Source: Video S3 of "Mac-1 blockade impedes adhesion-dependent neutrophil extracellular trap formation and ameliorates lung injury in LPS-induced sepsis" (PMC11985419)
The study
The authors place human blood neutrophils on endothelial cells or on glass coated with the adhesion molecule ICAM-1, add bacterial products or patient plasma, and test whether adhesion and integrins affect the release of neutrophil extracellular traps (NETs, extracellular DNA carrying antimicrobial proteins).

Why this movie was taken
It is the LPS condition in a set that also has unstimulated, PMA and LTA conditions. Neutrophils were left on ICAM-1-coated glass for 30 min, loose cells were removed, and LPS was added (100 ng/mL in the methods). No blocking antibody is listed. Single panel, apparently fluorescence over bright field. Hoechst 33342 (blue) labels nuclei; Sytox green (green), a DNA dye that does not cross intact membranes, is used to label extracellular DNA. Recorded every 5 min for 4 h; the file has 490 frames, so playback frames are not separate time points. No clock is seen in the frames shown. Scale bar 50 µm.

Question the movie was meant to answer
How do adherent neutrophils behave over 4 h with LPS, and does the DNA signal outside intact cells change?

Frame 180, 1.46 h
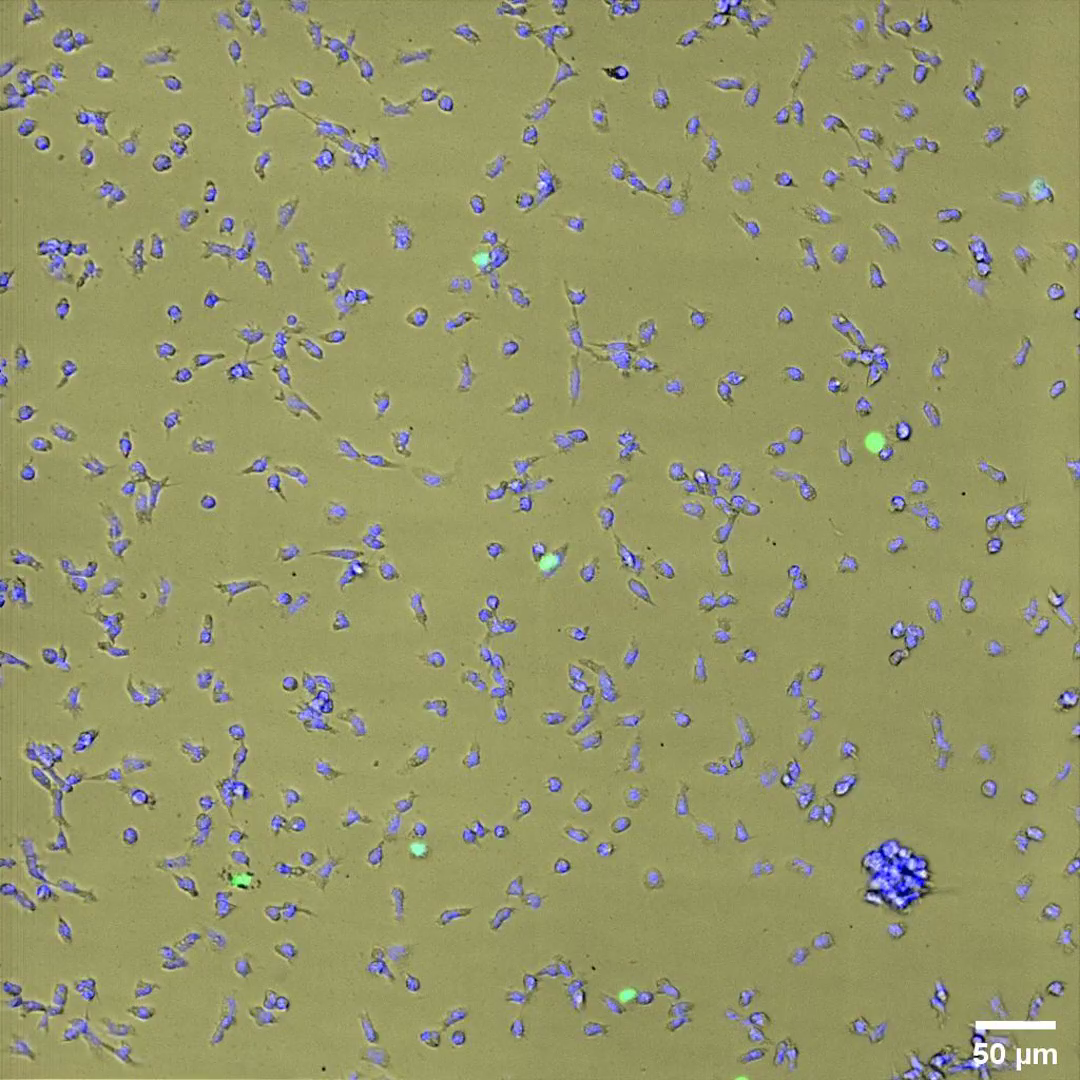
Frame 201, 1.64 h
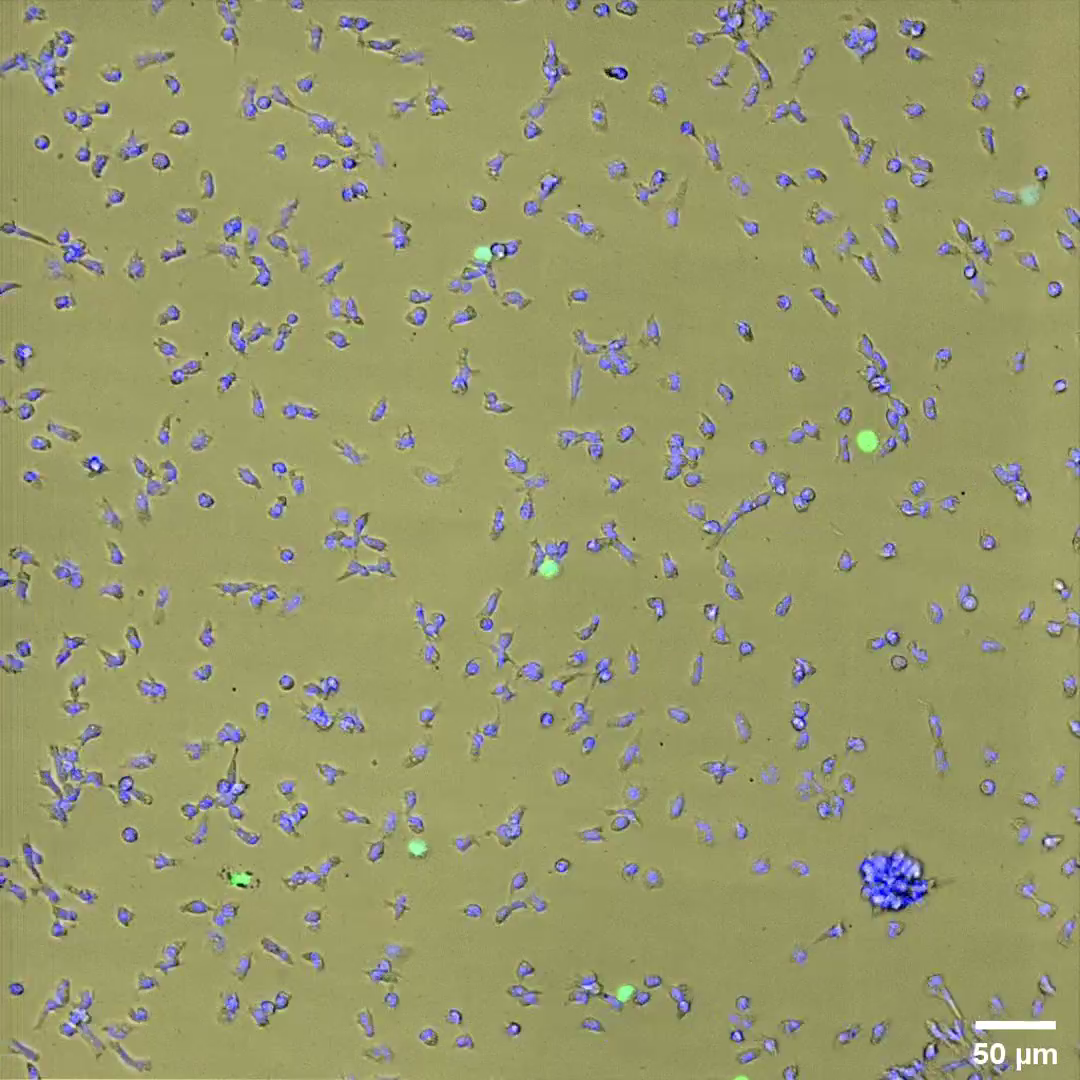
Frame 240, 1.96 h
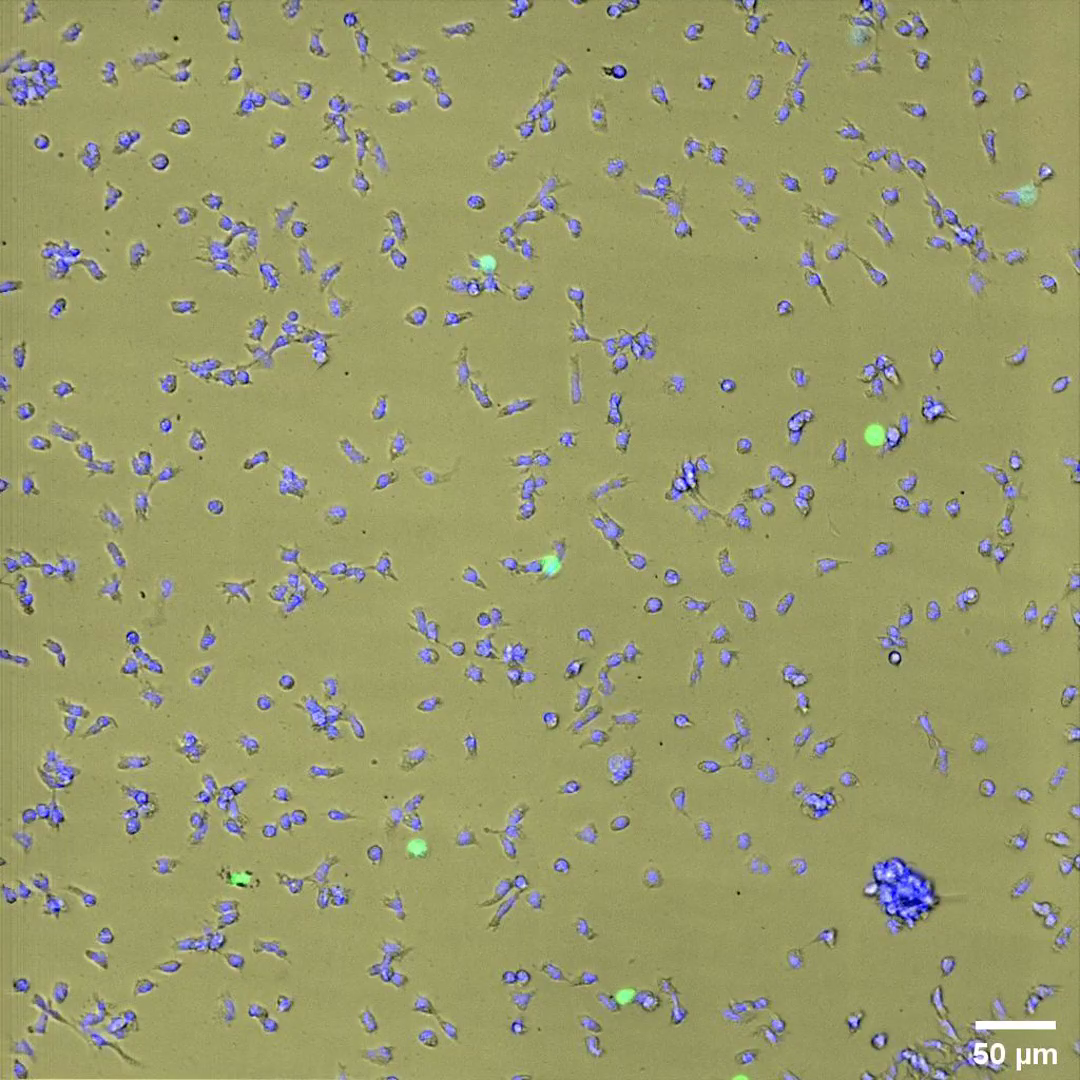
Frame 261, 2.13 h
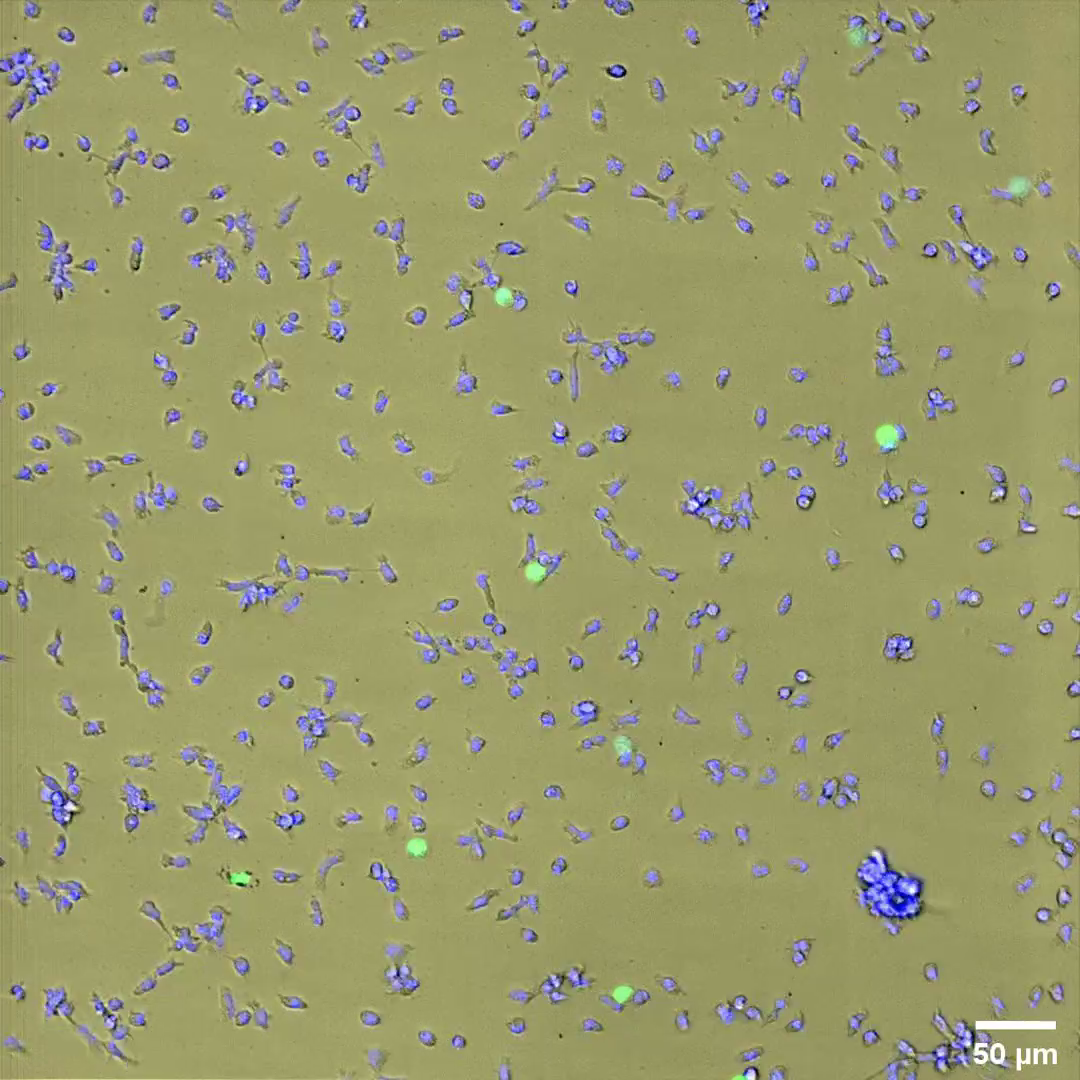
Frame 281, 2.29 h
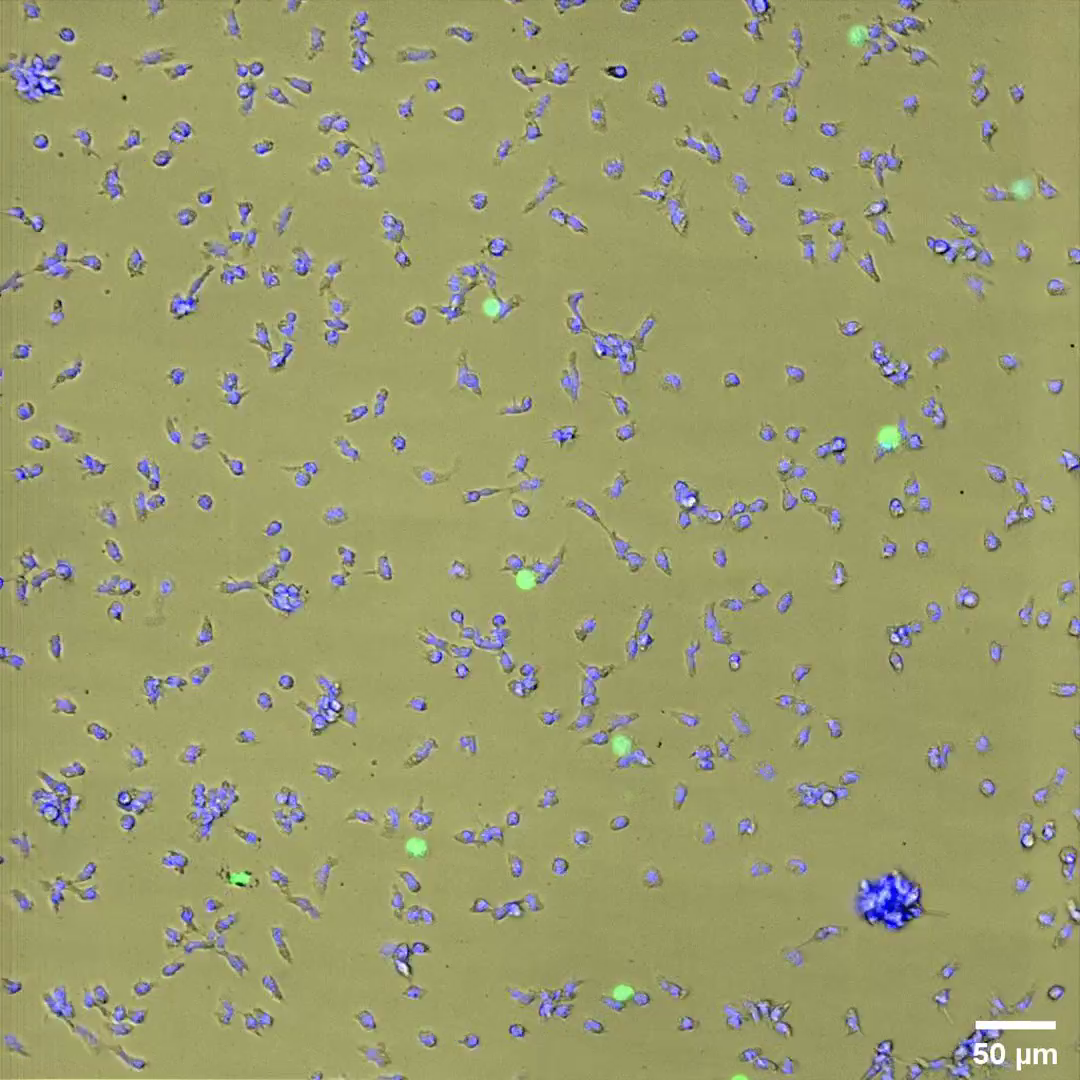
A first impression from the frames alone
Clusters that appear to disassemble gather again at nearly the same places. The group right of centre is recognisable within roughly 20 µm of one place from about 1.4 to 4.0 h, despite repeated knots, arcs, files and rosettes. The group above and right of centre recurs from about 1.2 to 4.0 h, and the one near the upper-left corner from about 1.8 to 4.0 h. The notes treated openings as reversals, but these may be breathing clusters whose cells stay linked or return. Inference: persistent thin tethers, a local chemoattractant source, deposited membrane or locally better ICAM-1 could give a site this memory. This would let net clustering rise while contacts look transient. Random re-encounter in a dense field is the main alternative.

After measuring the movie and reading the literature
Neutrophil clumps loosen but often keep their place
In one LPS movie, the three white-cell clumps the first reader named loosen and tighten in place without scattering, and about half of all clump sites thin out for 15 minutes or more and then fill again, largely because many cells, single ones included, barely move.

The cause is untested here: cells could not be followed through knots, there is one LPS movie, and no other movie matches its density. What can be tested is whether clusters return to places, and whether resident cells suffice to explain it.

The return is real. At 1 h lag, 57% of 461 cluster centres have a cluster within 20 um, against 5% for random points and 12% for random cell positions. The movie has 49 real time points and little drift.

Coming apart is a matter of degree. At 3 of 3 named sites, cell density after about 1.3 h dips below threshold for only 5-10 min. Close up, the right-of-centre group is loosely there from the start, splits into sub-knots joined by thin strands, spreads and tightens. Across all 33 sites, though, 17 had gaps of 15-95 min before filling again, and 6 were empty at the end. The named sites are the steady ones.

Why the same place? Many cells stay. Of 466 isolated starts, 199 could be followed for 60 min and ended within 10.5 um; 242 others could not be linked, so the true share is unknown. Chance-corrected overlap within 10.5 um is 0.59 at 1 h, but only 0.35 within 5.3 um. Isolated cells show it as well as crowded ones, and unstimulated and LTA cells show it without strong clustering. At matched local density, the effect of having been a cluster falls from an odds ratio of 7.6 to 2.07 after 15 min off and from 4.2 to 1.44 after 30 min. It does not reach 1, so strands, cell stickiness, a local attractant or the surface may add a modest memory. The movie cannot choose.

Place-keeping does not explain growth. Clustered area rises from 0.21% to 2.81% and the clustering index from 34 to 98. Attraction or stickiness is inferred. Four other movies measured show at most small index rises, the largest 46 to 59, at half the cell number or less, so LPS and crowding are not separated.

Place-keeping is weaker with Mac-1 blocked under LPS, and absent under LTA plus antibody, where drift correction failed but cells visibly rearrange. This is a lead, one movie each.

The paper, in the passages and Figures 2, 3, 5 and 6, reports NETs only. Dish clustering of neutrophils is known. The remainder is a modest new description.

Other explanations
1. Chance re-encounter alone: 57% of 461 against 5-13% at 1 h, and clustering index rises to 98 where random placement of single-sized objects gives 34. Rejected as the whole story; 0.03.
2. Thin tethers or cell-cell cohesion pulling cells back: strands seen between sub-knots, and the density-adjusted history effect fades with gap length. Strands were not counted and no force or membrane label exists. Likely contributor; main cause 0.2.
3. Local chemoattractant source (LTB4 or similar): fits the local gain at above-right and upper-left, 2 of 3 named sites; untested. Main cause of place memory 0.1.
4. Better ICAM-1 patches or membrane left behind: would also give an odds ratio above 1 after 30 min off; early density fits but so does uneven seeding. Untested; 0.07.
5. Artefact: held frames and drift checked. Threshold flicker explains many one-point gaps but not the 15-95 min gaps at 17 of 33 sites.

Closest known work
Nearest opened: PMC10777075 (keyword passages). Same: growing neutrophil clusters in vitro; it says LTB4-dependent clustering in a culture dish was already known. Differs: printed targets and, in the passages read, no place-keeping or re-filling of untargeted clusters. What is left as new is only the description and counts of loosening and re-filling in place on ICAM-1 with LPS.
PMC4965216 (passages): human neutrophil homotypic aggregation by anti-CD13 cross-linking; different trigger, no site recurrence in the passages read.
PMC9630475 (passages): failed tail retraction elongates and slows human neutrophils; cites LPS as a chemotaxis stop signal. Bears on place-keeping, not clustering.
Not opened, openings only: PMC7372224 and PMC8298094 (swarms), PMC3736131 (tethering cytonemes), PMC10579820 (clustering with NETs through P2X1).

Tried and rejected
Claim that clusters in general never disassemble: dropped after counting 33 sites (17 had gaps of 15 min or more). Independent-anchor surrogate from nucleus peaks: discarded, since peaks merge in knots and even the real data show no clear rise on it (0.06 to 0.64%), so it cannot find the known clustering. Tracking through knots: not done, as identities are unsafe at 5 min; only isolated cells were linked. Video7 drift correction: failed (image correlation jumps of over 250 px). Video2: blank Hoechst time point, not used for clustering.

